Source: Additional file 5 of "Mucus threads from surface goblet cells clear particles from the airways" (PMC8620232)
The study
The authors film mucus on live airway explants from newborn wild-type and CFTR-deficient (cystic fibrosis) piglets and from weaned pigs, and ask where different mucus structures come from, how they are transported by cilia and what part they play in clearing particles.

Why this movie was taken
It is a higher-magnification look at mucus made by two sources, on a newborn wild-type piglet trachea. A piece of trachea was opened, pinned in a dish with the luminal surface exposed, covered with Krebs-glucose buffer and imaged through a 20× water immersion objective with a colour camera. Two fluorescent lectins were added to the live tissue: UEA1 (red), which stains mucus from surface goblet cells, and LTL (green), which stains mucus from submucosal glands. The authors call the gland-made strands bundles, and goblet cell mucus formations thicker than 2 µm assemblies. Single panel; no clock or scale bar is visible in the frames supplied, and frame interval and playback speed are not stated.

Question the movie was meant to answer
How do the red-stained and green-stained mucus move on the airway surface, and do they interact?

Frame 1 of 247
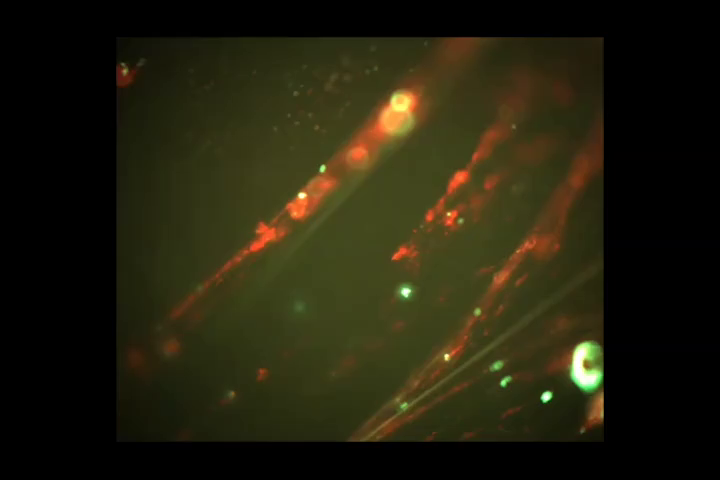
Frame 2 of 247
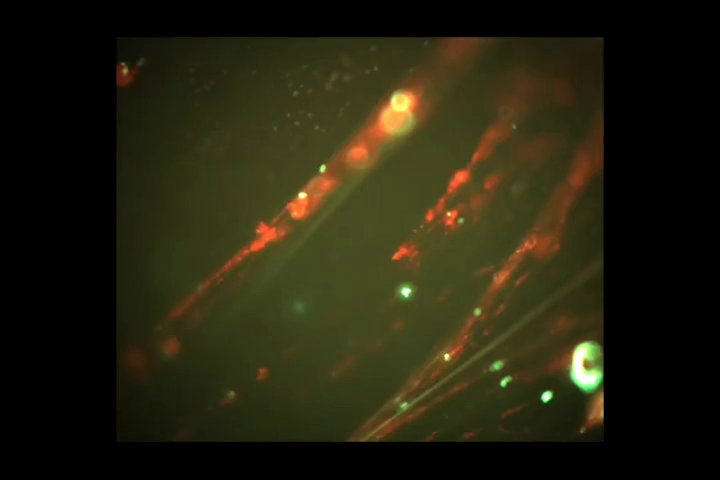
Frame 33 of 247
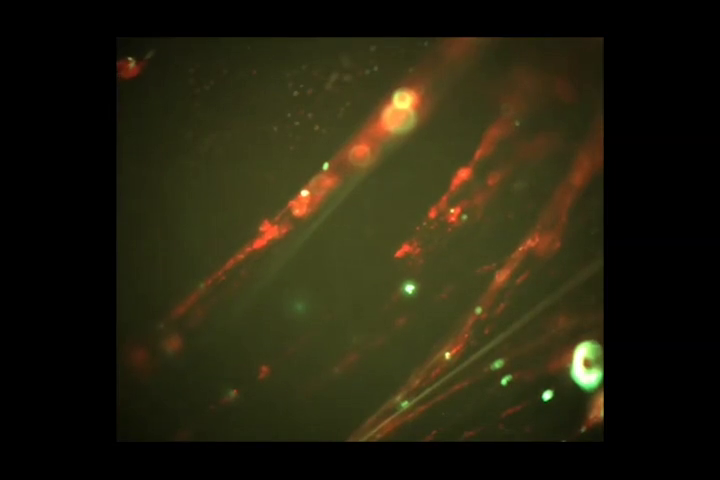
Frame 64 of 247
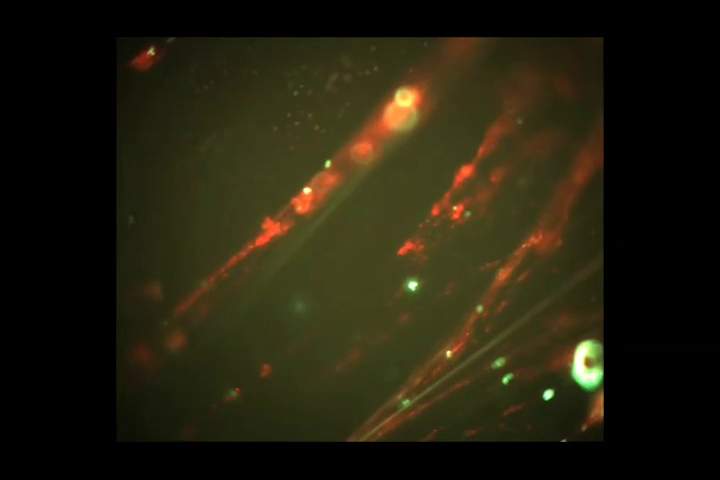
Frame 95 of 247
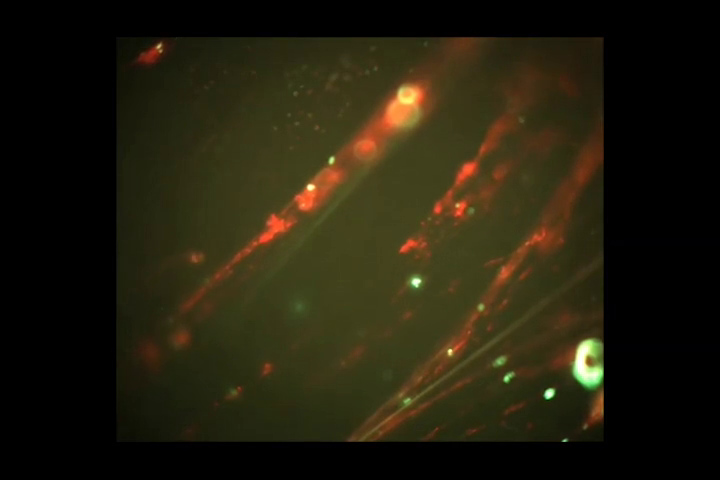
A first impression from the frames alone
The assembly seems to travel on a slope or roll, with its front out of focus while its rear sharpens. Seen: the LTL-positive body on the flank is compact and sharp at frame 1 and becomes a larger, dimmer, rounder disc by about frames 190-247. The UEA1-stained clumps just behind it become crisper, and a small dual-labelled spot becomes visible on the tail after about frame 134. The front bodies look like discs and rings throughout, with the two lectin signals slightly offset. The fixed specks nearby keep roughly the same focus, which argues against simple focus drift. Inference: the front may be lifted off the cilia while the rear stays in contact. That would explain why the front is slower and the assembly shortens. The 'rounded bodies' may then be defocused particles rather than cells. A roll about the long axis or a tilted tissue surface could look similar.

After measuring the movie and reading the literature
Front of drifting mucus bundle loses focus
As one mucus strand moves along a piglet windpipe, two measured bright bodies in its front half widen and a third region loses fine detail as if leaving the microscope's focus, but the claimed sharpening of the rear did not survive measurement, and whether the front is lifted off the cilia cannot be told.

The key test of the headline came out half negative. The first reader said that the front of a drifting mucus assembly is out of focus while its rear sharpens. When I tracked five patches in the rear and measured fine detail, none clearly sharpened, and one became less crisp. The same measure caught a bead that visibly sharpens and the flank body that visibly blurs. The two clumps are partly saturated, so a small change there could be missed.

The front half is different. The green body on the flank keeps its width to about frame 121 and then widens from 2.3 to 3.6 px, with its total light nearly unchanged. A disc further forward grows from 9.95 to 13.5 px in radius. Thus 2 of 2 fitted front bodies widen, and a third region loses detail. The foremost body could not be fitted. Static specks do not blur, so focus drift is excluded.

Defocus is the best reading. In the published 6-min panel, beyond the end of this film, a ring lies where the compact yellow spot should be, though its identity rests on position and spacing. One floating speck here turns from dot to disc, and one strand-borne body does so in Additional file 6. At least some rounded bodies are therefore probably defocused particles. The foremost ones were never seen in focus, so cells cannot be ruled out there.

What moves them out of focus is untested. Neither of two bodies shifts sideways, which speaks against a roll. Specks beside the bundle show no significant blur trend, p 0.07, which speaks weakly against tilt of the whole explant. Local relief, bundle thickness or lifting remain. The bodies do not follow one blur-versus-position curve. The apparent front is not an end.

The order of advance is mostly faster toward the rear, but the rearmost body breaks it. Flank-to-spot distance falls 7%, too much for a gentle slope, so it is more likely compaction within the bundle. Uneven speed along bundles is already reported by this group.

Figures 1-4 were viewed. The authors treat the object as a coated gland bundle, and I found no comment on height or focus. The result applies to one bundle, with one similar body in one other movie. It is mainly a caution about reading sizes where a strand leaves focus.

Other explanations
1. Focus or stage drift: under 3%. Static specks do not blur.
2. Roll about the long axis: about 10%. Lateral coordinate unchanged, flank 343.7 to 343.7, spot 349.0 to 349.0 px. Only these two bodies were tested, and a body near the side of the bundle could change height with little sideways shift.
3. Local tissue relief under the bundle, mucus staying on the cilia: about 50%. For: in Additional file 6 static epithelial texture is sharp in patches and blurred in others. Against: no matching trend in adjacent specks.
4. Bodies riding high on a thick bundle, or a front lifted off the cilia: about 35%. For: specks beside the front stay sharp, and bundle diameter is about 25 um. Against: cilia contact unmeasured, and the apparent front is not an end, since a blurred red band continues to the top of the field.
5. Swelling or stain loss of the bodies: about 5%. Light is conserved in the flank body.
6. Foremost bodies are large cells: about 15%. They were never seen in focus.
The slope does not explain shortening: about 6 degrees foreshortens by under 1%, but the flank-to-spot distance fell 7% (33.9 to 31.4 px).

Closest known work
Nearest, PMC5596833 (opened, passages): piglet gland bundles coated by MUC5AC, floating on and in the surface liquid, with velocity varying along single bundles and several anchoring points. Same: coated bundle, uneven speed along it. Left as new: only out-of-plane position of bodies within one bundle, seen through defocus, cause unknown.
PMC10661087 (opened, passages): models strands in two dimensions because a 7-10 um fluid layer confines them vertically, and has a front that buckles on meeting a goblet cell. Differs: no out-of-plane motion; the 20x explants here are under buffer.
PMC3553101 and PMC11444503 (not opened, listing only): micro-OCT of surface liquid depth and transport, a method that could settle height.
PMC3104330 (not opened, listing only): depth tracking from multi-focal images, a related optical approach.
PMC9060506 (not opened, listing only): elastic strands in CF pigs; about recoil.

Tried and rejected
Rear sharpening: strip metric inconclusive; tracked-patch metric negative, 0 of 5, with working controls. Disc fit on foremost body diverged. Third-body template track slipped, replaced by disc-fit positions. Whole-explant tilt: no significant trend in specks. One common blur-versus-position curve: bodies disagree. Roll: no lateral shift in 2 of 2 bodies. My earlier suggestion that the late tail spot is an early smear coming into focus is withdrawn as untested.

